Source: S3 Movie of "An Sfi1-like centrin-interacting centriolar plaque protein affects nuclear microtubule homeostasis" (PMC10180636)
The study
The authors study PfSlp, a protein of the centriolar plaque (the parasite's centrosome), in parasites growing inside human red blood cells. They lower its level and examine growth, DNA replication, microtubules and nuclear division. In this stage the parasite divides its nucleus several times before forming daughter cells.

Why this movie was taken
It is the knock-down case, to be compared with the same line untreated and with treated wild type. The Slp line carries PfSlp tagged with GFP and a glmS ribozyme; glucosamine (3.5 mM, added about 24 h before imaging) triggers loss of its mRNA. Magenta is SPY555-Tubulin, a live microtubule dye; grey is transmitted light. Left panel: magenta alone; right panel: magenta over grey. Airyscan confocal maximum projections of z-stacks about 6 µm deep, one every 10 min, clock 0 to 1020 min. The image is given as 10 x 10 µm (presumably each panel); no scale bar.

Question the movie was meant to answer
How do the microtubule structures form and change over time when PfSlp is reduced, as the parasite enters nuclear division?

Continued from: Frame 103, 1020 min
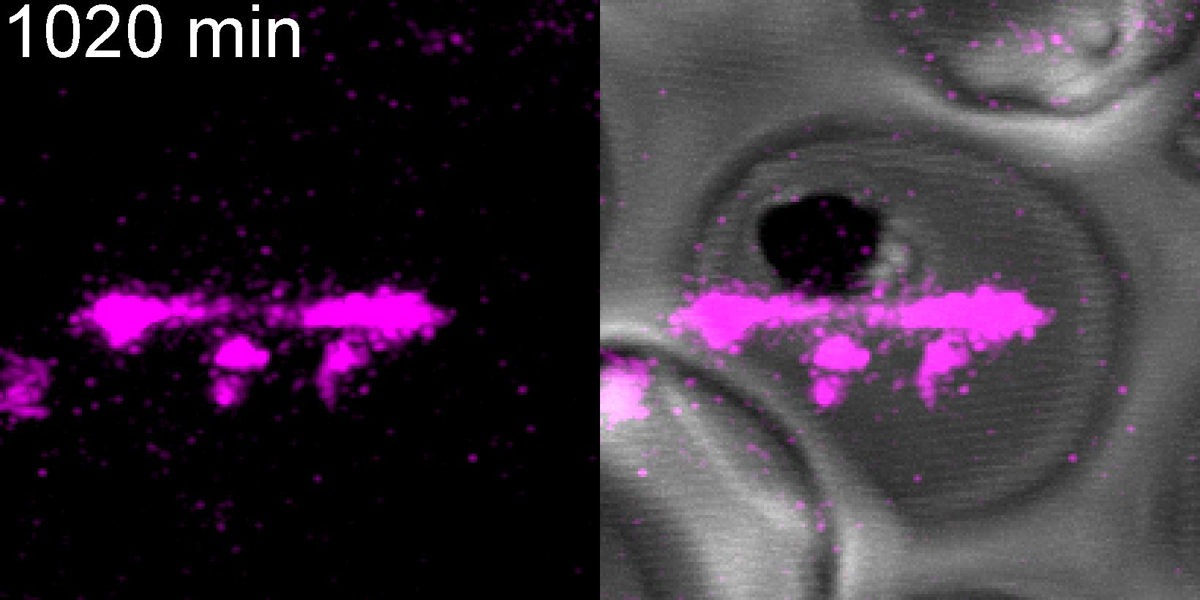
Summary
*P. falciparum* divides its nuclei inside an intact envelope, using microtubules nucleated by centriolar plaques. Here one parasite in a red cell, presumably with reduced PfSlp, has no detectable SPY555-Tubulin structure at 0 min. Faint, flickering clusters, probably a hemispindle, appear beside the food vacuole from about 40 min. A lasting compact focus, probably the first mitotic spindle, forms between 170 and 200 min and stays single until 390. It then loosens, dims, and opens into two clusters 1.2-1.4 µm apart at 480-490 min, which close up again by 510-520. A rod follows, reaching just over 2.2 µm at 650 min and 3 µm at 740. From 830 min its tubulin rises severalfold and polymer builds up at its ends and alongside it. A third mass is first seen at 850 min, comes and goes, and persists from 890; a fourth appears at 940 and persists. The bright ends move apart slowly, from about 2.8 µm at 870 min to 4.2 µm at 960, then hold at 4.2-4.4 µm. At 1020 min the midzone is weak, but no clean division is shown.

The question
Largely. With PfSlp probably reduced, microtubules still form a hemispindle and a compact focus. The compact stage lasts about 200 min, against 130-150 min in the untreated and treated wild-type controls. In both controls the spindle then loosens, reaches about 3 µm and separates into two foci within 30-60 min, and many foci follow. Here the first opening closes up again (480-520 min), a rod extends over hours (610-960), and it grows longer than the control spindles without resolving. Side masses accumulate (850, 890, 940), and midzone gaps (720, 750, 940, 1000) refill or stay spanned. This suggests that timely, lasting spindle separation is impaired more than nucleation. In the companion knock-down movie with a DNA dye, one tubulin focus sits in a single DNA mass that grows several-fold without dividing, which supports failed nuclear division. Each movie shows one cell, and knock-down level and plaques are unseen.

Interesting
1. The parasite holds two side foci about 1.5-1.7 µm apart for most of 950-1020 min, and at 980-990 they move differently from the spindle. They could be extra plaques, a second nucleus's arrays or detached bundles. The foci are clear; their identity is uncertain. In the DNA-labelled knock-down parasite, several small foci appear late around one undivided DNA mass, so extra arrays in one nucleus are plausible. Imaging centrin, DNA and the nuclear envelope, or expansion microscopy, would distinguish these.

2. The spindle more than doubles its tubulin and gains about 1.5 µm in length from 870 to 960 min while its midzone thins and refills. Pole separation and microtubule growth seem to continue without the bridge being cut. I am moderately sure, because tilt and detection limits contribute. Faster volumetric imaging with photobleaching recovery, and a midzone kinesin marker, would test this.

3. A small tubulin cluster over a neighbouring red cell persists from roughly 200 to 1020 min while the main parasite's array elongates. It could be a second parasite held before spindle extension, revealing variable knock-down. Confidence is low: it is cropped at the field edge and could be a dye aggregate. Wider fields with DNA and PfSlp-GFP levels per cell would tell.

